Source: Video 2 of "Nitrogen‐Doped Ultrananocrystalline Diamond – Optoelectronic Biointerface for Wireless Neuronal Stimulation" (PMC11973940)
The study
The authors grow a thin film of nitrogen-doped diamond on silicon, a wireless device that turns light pulses into current in the surrounding fluid, and test it under explanted retinas from 3-month-old RCS rats, whose inherited retinal degeneration leaves them without an intrinsic light response.

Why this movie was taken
It is one of four movies testing different light protocols on the same field. The text links this one to single 500 ms pulses of 595 nm light at 4.3 mW/mm², the higher of two intensities, one pulse every 5 s, 12 trials. Light comes from an optical fibre about 350 µm to the side of the field, to limit light artefacts. The retina lies on the device with retinal ganglion cells facing up; their somas are labelled with the calcium dye OGB-1 (green, brighter when calcium rises). Single confocal view, 159 × 159 µm, acquired at 7.8 Hz at room temperature. No clock or pulse marker is visible in the two frames supplied; about half the file's frames are repeats, so playback timing is uncertain.

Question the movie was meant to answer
Does calcium in the ganglion cells change with the light pulses, and if so, in which cells and with what time course?

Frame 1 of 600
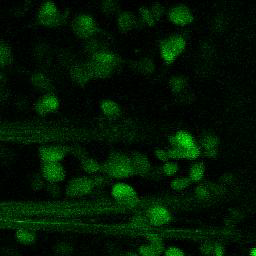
The retina's output layer is in view: ganglion cell somas, roughly 8-15 µm across, lie among bundles of axons that run in parallel and would normally carry spikes to the optic nerve. In a healthy retina, photoreceptors drive bipolar cells, which excite the ganglion cells. In RCS rats the pigment epithelium fails to clear shed outer segments and photoreceptors die, yet many ganglion cells survive, as the numerous rounded, dye-filled somas here suggest. Some of the smaller ones could be displaced amacrine cells, which share this layer in rats.

With ganglion cells facing up, the diamond film lies against the degenerated outer side. The experiment asks whether its light-driven current can depolarise ganglion cells, directly or through surviving bipolar cells. Spiking would open voltage-gated calcium channels, and OGB-1 would report the calcium entry as a quick rise and slower decay, smoothing over individual spikes.

For now this is only a starting point. OGB-1 binds calcium tightly and glows even in resting cells, so the brighter somas need not be active; dye loading and depth in the confocal plane probably explain much of the variation. The axon bundles also hold dye. One frame cannot show whether a pulse has arrived or any cell is responding.

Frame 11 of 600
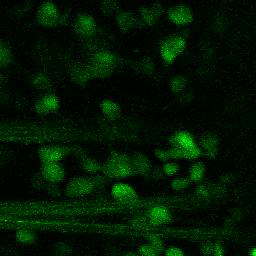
The ganglion cells hold a steady resting calcium level over this short stretch, probably around a second. No soma brightens and then decays: the bright cells beside the axon bundles, the cluster of smaller somas near them and the dimmer cells elsewhere all keep their OGB-1 signal, apart from grainy flicker that reverses from frame to frame. The axon bundles are equally steady.

Pumps and exchangers are probably balancing a small calcium leak, with no spike burst large enough to load the somas. Degenerating retinas often show raised spontaneous firing, but none is evident here. Sparse spikes could still be hidden, since a single one may change OGB-1 fluorescence by only a few percent.

With pulses 5 s apart and no marker, this could simply be the quiet period before or between pulses, so it serves as a provisional baseline and not as evidence that the device failed to excite the cells.

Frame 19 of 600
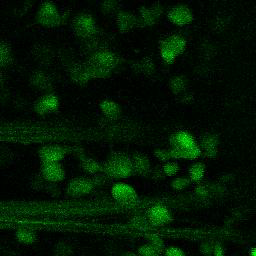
The ganglion cells stay near resting calcium, and nothing here looks like an evoked response. The most suggestive cell is the brighter of the two somas just above the upper axon bundle, whose OGB-1 signal is a few percent higher by the end. That is barely more than the flicker between frames, and it creeps up where an evoked burst would jump, so at most it hints at a slow calcium rise. The large soma beside the lower axon bundle, the small round cells nearby and the axon bundles are unchanged within their grain.

A burst of spikes during a 500 ms pulse would be expected to lift a soma's OGB-1 signal within a few frames, then let it decay more slowly as calcium is pumped out and released from buffers and dye. No cell follows that course, and the cell-free gaps show no stray light. Most likely no pulse has yet arrived, which extends the provisional baseline; a pulse that evoked only a few spikes, or none, cannot be excluded without a marker.

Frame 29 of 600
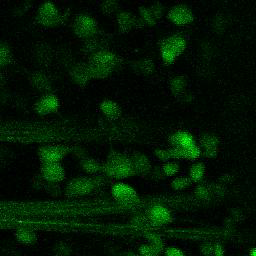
Nearly all the ganglion cells remain at resting calcium. The large soma beside the lower axon bundle neither brightens nor decays as a transient would, and the paired bright somas above it, the small round cells nearby and the axon bundles also hold their OGB-1 signal.

The brighter soma just above the upper axon bundle is the exception. Its signal keeps edging up, by about 3% over this stretch, while its neighbours stay level. A rise this slow does not fit one stimulus-locked burst; a gradual increase in its own firing or a slow calcium entry is possible, and so is a small local shift in focus.

OGB-1 releases calcium slowly enough, and somas clear it slowly enough, that a strong burst should leave a glow lasting several frames, and none is seen. At 7.8 Hz about 3.7 s have passed, less than one 5 s pulse cycle. The cells may therefore not yet have been stimulated, and their silence says nothing firm about whether the diamond film can drive them.

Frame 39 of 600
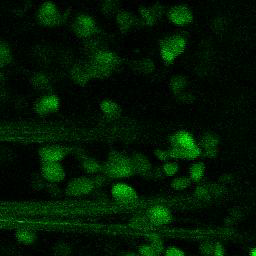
The ganglion cells are still unstimulated, as far as this stretch shows: no soma makes a fast rise followed by a decay. The large, dim soma between the axon bundles briefly looks brighter at one small spot, but this never fills the cell body, so it is better read as noise than as calcium entry. The large bright soma by the lower bundle, its neighbour among the axons and the small round cells nearby only flicker.

One cell does change slowly. The brighter soma just above the upper axon bundle has gained about 7% in OGB-1 signal since the first second, a smooth climb over some four seconds with little matching change in the somas around it. It is probably a slow calcium rise in that cell alone, since bleaching would lower the signal and a sample shift should move its neighbours too. No pulse seems to be its cause.

At 7.8 Hz about five seconds have passed, roughly one pulse interval. The dark gaps between cells do not brighten as stray stimulus light might make them, so these frames are probably a true pre-stimulus baseline.

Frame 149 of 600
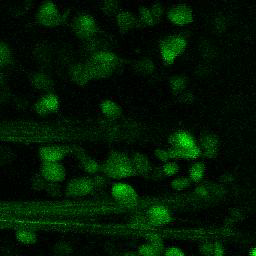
The retina has now been driven three times, and several ganglion-layer cells answer with calcium. A haze lifts the whole field, cell-free gaps included, from frames 42, 81 and 120, each time for about half a second. That 39-frame spacing is 5 s at 7.8 Hz, so the haze is almost certainly stray pulse light and marks each pulse.

After local haze is subtracted, the large soma beside the lower axon bundle jumps by about 18-20% as the light comes on, then decays over a second or two, as expected when a burst of spikes opens calcium channels and pumps clear the load. After the first pulse it rises a second time, to about 24%, half a second after light-off. The dim cell against the larger dim soma also rises at onset. The rightmost cell of the small cluster rises in the light and stays up after it.

The faint cell beside the round one among the axons does the reverse: no rise during the light, then a jump of roughly 15-30% as it ends. A cell below the lower bundle also peaks around light-off. The larger dim soma, the bright pair, the other small cluster cells and the axons follow mainly the haze and fall with it. Excitation is therefore selective, with cells differing in whether onset or offset drives them.

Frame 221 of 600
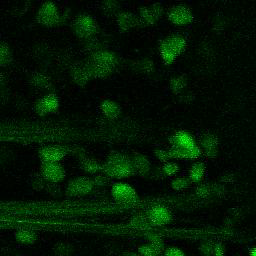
Two more pulses, at frames 159 and 198, again raise calcium in the same few cells. The large soma by the lower axon bundle jumps by about 18-19% within a frame of each haze and is still some 5-10% up half a second after it ends, so the gain outlasts the stray light. The dim cell against the larger dim soma also rises at onset, but at frame 198 it falls within a frame or two and shows a smaller second rise afterwards.

The faint cell beside the round one keeps its inverse timing, staying flat in the light and rising by about 15-20% once it stops. The rightmost small cluster cell changes its pattern: it rises during the first pulse, yet in the second it barely moves until the light ends, then gains about 16%. Its onset drive may sit close to threshold while its offset drive is stronger.

The larger dim soma, the bright pair and the axon bundles follow the haze and little else. Responding cells approach their earlier levels by frame 221, so clearance largely keeps up with entry at this pulse rate, and stable outlines argue against gross membrane damage.

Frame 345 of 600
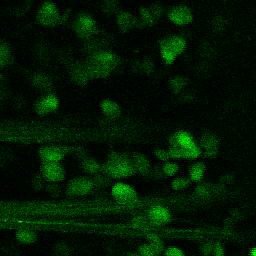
Pulses at frames 236, 275 and 314 each recruit the same ganglion-layer cells, so the responses follow the stimulus pulse by pulse. The large soma by the lower axon bundle rises by about 17-21% each time, peaks during the light and decays over the next second or two. The dim cell against the larger dim soma also rises in the light; at frames 236 and 275 it rises again when the light ends.

The faint cell beside the round one stays flat through every haze and then jumps by about 20-30%, clearest after frame 275. The cell below the lower bundle also peaks near or after light-off. The rightmost small cluster cell rises in the light at the first two pulses but, at frame 314, only after it. Offset activation could come from the reversed current of a capacitive interface, from OFF bipolar cells or from rebound after inhibition; calcium alone cannot separate these.

Haze lifts every soma and the empty gaps together and vanishes as the light stops, which distinguishes it from these lasting, cell-specific signals. Amplitudes hold up across the pulses so far, and the cells return close to rest before each new one.

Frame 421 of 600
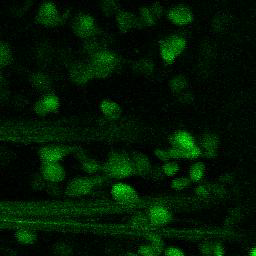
Pulses at frames 353 and 391 evoke calcium rises again, in the same cells and with the same timing. The large soma by the lower axon bundle gains about 19-24%, then is still roughly 5% or more above its pre-pulse level a second after onset. The dim cell against the larger dim soma rises in the light both times. The faint cell beside the round one rises only after it, by roughly 20%.

The rightmost small cluster cell shows how variable one neuron can be: at frame 353 it rises about 20% as the light starts, while at frame 391 it does not rise until the light ends, and then only by about 10%. Fluctuating inhibition or a background membrane potential close to threshold could explain that, but neither is reported here.

Between the pulses, near frame 379, the dim cell against the larger dim soma brightens by about 15% and fades within a second. No haze accompanies it and its neighbour stays level, so this looks like a spontaneous calcium transient. The larger dim soma, the bright pair and the axon bundles still track the haze and little else.

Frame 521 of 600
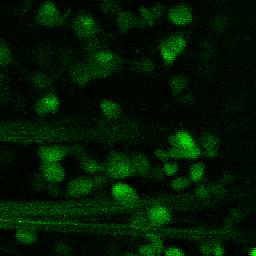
The ganglion-layer cells respond to two further pulses, at frames 430 and 469, and then fall quiet. The large soma by the lower axon bundle rises by about 14% at the first and remains some 10% up for more than a second, a more drawn-out response than usual; at the second it gains about 19% and decays normally. The faint cell beside the round one again waits for light-off, then rises by over 20%, as strongly as after most earlier pulses. The rightmost small cluster cell rises in the light at frame 430 and only after it at frame 469.

These are the eleventh and twelfth pulses, and no haze comes near frame 508 when a thirteenth would be due, so the planned train is over. None of the responding cells rises then either, which ties their calcium to the light and not to some internal rhythm of about 5 s.

By frame 521 the responding cells are close to the levels they held between pulses. The persistence of full-sized responses to the last pulse argues against strong desensitisation at this rate, and unchanged outlines argue against gross damage.

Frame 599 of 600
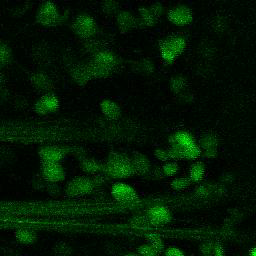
The ganglion-layer cells finish the movie at rest, with no calcium transient clear of the noise in any of them. From frame 521 to 599 the large soma by the lower axon bundle, the round cell among the axons with its faint neighbour, and the small somas vary only by grain. The cell-free gaps do not flash near frames 547 or 586, where the 5 s rhythm would have continued, so this is recovery after the twelve-pulse train.

That silence is useful because the same cells produced rises of some 10-20% after pulse after pulse. Without light they show nothing comparable for ten seconds, so the earlier rises were evoked and not frequent spontaneous bursts. The responding cells end about 2-4% above their level before the first pulse, but the larger dim soma, which hardly responded, ends about 3% up too; slow drift explains this at least as well as retained calcium.

Outlines and dye remain stable, which argues against gross membrane damage. Whether current from the film, heating or some remaining light sensitivity excited the cells cannot be told here; light on the same retina without the film would help decide.

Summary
Retinal ganglion cells sit at resting calcium until something depolarises them. Spiking opens voltage-gated calcium channels, OGB-1 brightens, and pumps and buffers then restore the baseline. Here the diamond film's light-driven current is the intended trigger, acting directly or through surviving bipolar cells.

A whole-field haze of about half a second comes twelve times, starting near frames 42, 81, 120, 159, 198, 236, 275, 314, 353, 391, 430 and 469. The mean spacing of 38.8 frames is 5 s at 7.8 Hz, so it is stray pulse light. Above it, a few cells show calcium rises that outlast the light. The large soma beside the lower axon bundle rises by about 18% at onset after every pulse and decays with a time constant near 1.4 s. The faint cell beside the round one among the axons rises by about 19%, but only once the light ends. Before frame 42 and after recovery from the last pulse, these cells stay at rest. Dye and outlines remain stable.

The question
Yes: calcium changes with the pulses, selectively and with more than one time course. With local haze subtracted, five cells respond clearly. The large soma and the dim cell against the larger dim soma rise at onset; the faint cell rises after light-off; the cell below the lower bundle peaks around light-off; and the rightmost small cluster cell rises at light-off, with an onset response on only some pulses. Decay takes roughly 0.7-1.4 s. About half of 32 cell bodies remain consistently above baseline half a second after the light, many by only 2-5%, part of which may be out-of-focus glow. The larger dim soma, the bright pair and the axons show little beyond the haze. What the movie cannot show is the cause: film current, heating and residual light sensitivity all need controls without the film.

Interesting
Onset and offset drive different cells. A capacitive current that reverses when light stops, ON and OFF bipolar pathways, or rebound from inhibition could each do this. In RCS retina on photovoltaic arrays, many ganglion cells are first inhibited and then excited by a pulse, firing most at the start and end of a burst (PMC5816604). Confidence is high for the timing and low for the mechanism; synaptic blockers and faster recording would test it.

Cells probably differ in threshold. In Supplemental Video 1, on the same field, the haze is about a quarter as bright; the large soma still rises by about 20%, whereas the faint cell and the cell below the bundle hardly respond. Confidence is moderate; a graded intensity series would test it.

Responses persist. The large soma's last four responses average the same as its first four, although the first pulse alone gave a marked second peak. The rightmost small cluster cell perhaps weakens. Confidence is moderate for persistence at this slow rate; longer trains would test it.

Spontaneous calcium activity is sparse but not absent. The brighter soma above the upper bundle climbed about 7% before any pulse, and the dim cell against the larger dim soma flashed by about 15% near frame 379 with no light. Degenerating RCS retinas often fire spontaneously (PMC5816604), and single spikes may be hidden at this dye sensitivity and temperature. Confidence is low; recording spikes during imaging would test it.

